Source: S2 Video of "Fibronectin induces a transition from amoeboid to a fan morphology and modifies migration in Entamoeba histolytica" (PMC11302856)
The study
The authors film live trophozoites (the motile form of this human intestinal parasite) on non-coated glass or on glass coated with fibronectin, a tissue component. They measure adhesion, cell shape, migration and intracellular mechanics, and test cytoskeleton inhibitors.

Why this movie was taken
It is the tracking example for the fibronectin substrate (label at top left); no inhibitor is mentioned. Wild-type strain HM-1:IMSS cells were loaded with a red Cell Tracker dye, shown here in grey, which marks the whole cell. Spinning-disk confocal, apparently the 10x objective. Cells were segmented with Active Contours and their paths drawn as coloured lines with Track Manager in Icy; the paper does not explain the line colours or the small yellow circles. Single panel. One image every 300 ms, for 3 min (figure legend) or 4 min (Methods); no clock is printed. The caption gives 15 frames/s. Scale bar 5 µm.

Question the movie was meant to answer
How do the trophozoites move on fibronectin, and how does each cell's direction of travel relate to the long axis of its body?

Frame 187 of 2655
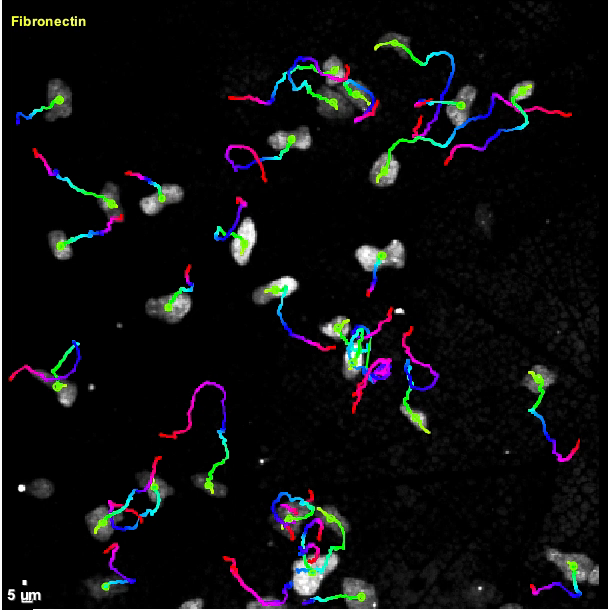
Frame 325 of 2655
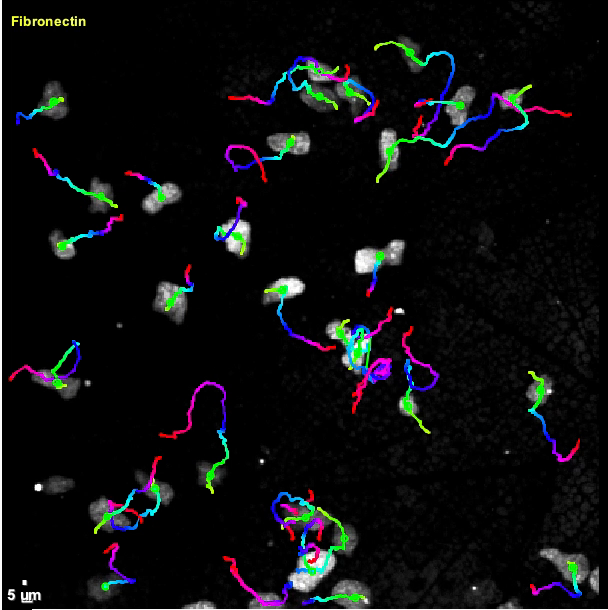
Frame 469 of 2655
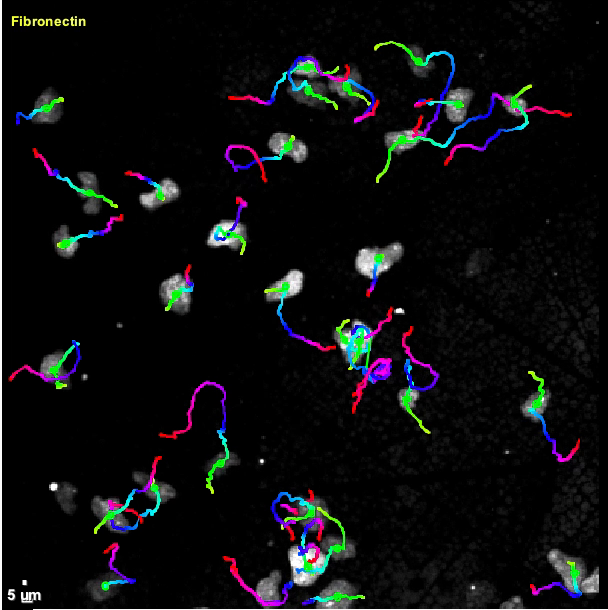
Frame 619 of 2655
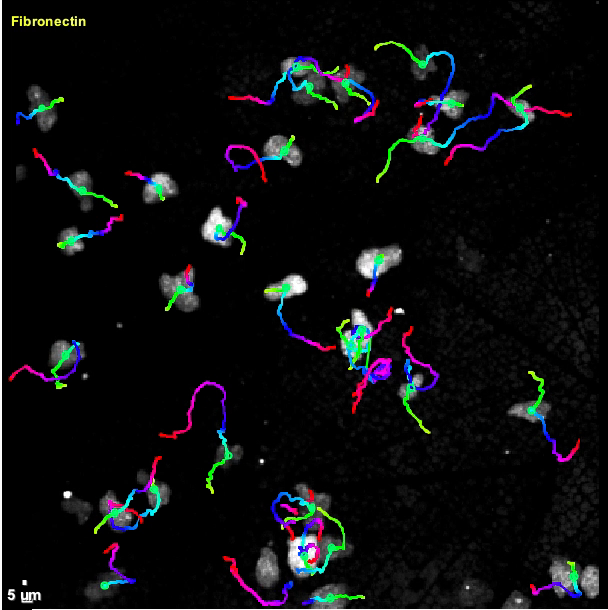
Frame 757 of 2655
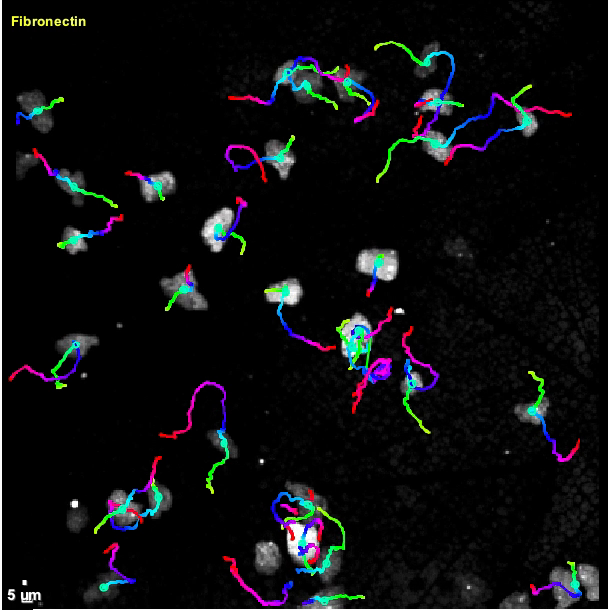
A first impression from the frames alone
A bright particle seems to stay at the rear of one trophozoite through two turns. A compact bright particle appears beside the dim cell by about frame 132 and then travels with it. It lies behind the cell as the cell moves inward from the edge, behind it again after the cell turns (about 725-1383), and behind it once more when the cell swings back inward (about 1449-1646). Fixed debris elsewhere does not move, so something is carrying the particle. Entamoeba is known to sweep surface-bound ligands and debris into a posterior uroid. If this is a uroid cap, the cell has a rear that outlasts changes of heading, whereas the notes describe fronts and rears that are repeatedly rebuilt. On fibronectin, the rear may be the stable pole while the front is the part being chosen. That this is a uroid is inference.

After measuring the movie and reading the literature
One amoeba tows a particle at its rear
In one dysentery amoeba out of one that could be tested, a bright speck stays at the back through two bends like a trailer: the cell turns first, its body swings round, and the speck follows along nearly the same path.

First, what could not be tested. The idea that the rear is a stable pole while the front is chosen needs a reversal, several marked cells and a marked cell on glass. This material has one marked cell, two turns and no reversal. The one measurement that bears on steering came out against the rear: the heading changes before the body axis does.

What is seen is clear for that one cell. A dim, untracked trophozoite enters at the lower left with a bright round particle behind it; both cross the image border, so the particle did not arise at frame 132. Through 282 images the particle stays about 18 px from the cell centroid while the cell moves some 134 px and its axis swings about 100 deg and back. It is in the rear half in all but at most 2 of 278 images under 12 settings. The signal between particle and cell never falls to background, and close-ups show a tapering tail, although glare from the saturated particle may add to it. Four of four fixed specks do not move, and a free mote drifts upward while the particle goes down.

The order of events resembles a trailer. Heading turns first, the axis follows 80-110 file frames later, and the particle's heading 80-90 frames after that. The particle keeps within about 1 px of the cell's path, and a simple tow-line model fits to about 3 px. Some measurements fit less tidily: 15% of images are at least 45 deg off heading, with mismatches of 60-73 deg at the turns, and the circular-shift test is inconclusive.

So attachment to the rear and towing is likely. That the site is a uroid, and how the particle got there, remain inference. The cell is mostly longitudinal (73% of all outlines, 81% of elongated ones), unlike the fan-shaped cells that the paper ties to fibronectin, so nothing follows about fibronectin. In S3, 0 of 2 cells carries a speck at its rear. After about frame 1600 neighbours and track lines hide the particle.

The passages and figures read in the source paper do not mention it. Its parts are known: Dictyostelium drags stuck particles, and this species caps bound ligands to a rear uropod and drags a large rear on fibronectin lines. What is left is one example of expected behaviour. Beads stuck to the tail, followed through reversals, would be the real test.

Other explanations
The first three are accounts of how or what is attached and partly overlap with the best explanation. 1) Passive towing from a sticky tail with no special rear identity, ~35%: for, the tow-line model fits to a median of 3.2 px and gives the same lag order; against, short distance and broad neck suggest contact with the body; cannot be separated here. 2) Active sweeping or capping of the particle to a uroid, ~20%: for, known in this species for bound ligands; against, no rearward motion along the surface is seen. 3) A rounded dye-rich cell fragment, shed tail or bridged division partner, ~15%: for, size, roundness, brightness; against, no budding or separation is seen. 4) Flow, drift or out-of-plane coincidence, <2%: against, the mote, fixed specks and constant distance. 5) Segmentation bias from masking the particle, <3%: against, 12 of 12 settings agree.

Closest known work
Nearest opened: PMC6364505 (passages): Dictyostelium cells pick up particles of 10 um and more by unspecific adhesion and drag them along; in 24 of 44 contacts the particle was attached. Same: an amoeboid cell carrying a stuck particle. Differs: species, and no analysis of rear angle through turns in the passages read. PMC3071361 (passages): in E. histolytica, bound surface receptors are capped to a rear uropod and shed. Same organism and pole; differs: soluble ligand, no particle followed through turns. PMC6117912 (passages): E. histolytica on fibronectin or erythrocyte lines migrates with a large rear uropod-shaped body drag; same rear structure, no particle. PMC5986921 (passages): actin fibres at the rear of polarised trophozoites; no cargo. Not opened (abstract only): PMC8595366, the rear of strongly polarised neutrophil-like cells is refractory to new inputs. Left as new: only the front-axis-particle order in one E. histolytica cell.

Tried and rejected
Drift and flow (fixed specks, mote); segmentation bias (12 settings); appearance at frame 132 as an event (border entry); the rear predicting a later heading (lag has the opposite sign); repeats in S3 (0 of 2 cells); unusual persistence of this cell (its median 200-frame heading change of 24.5 deg lies within the 16.5-96.5 deg of 18 other track segments, a check, some of which are interrupted or affected by overlay); a circular-shift test (inconclusive because of the lag and only two turns).

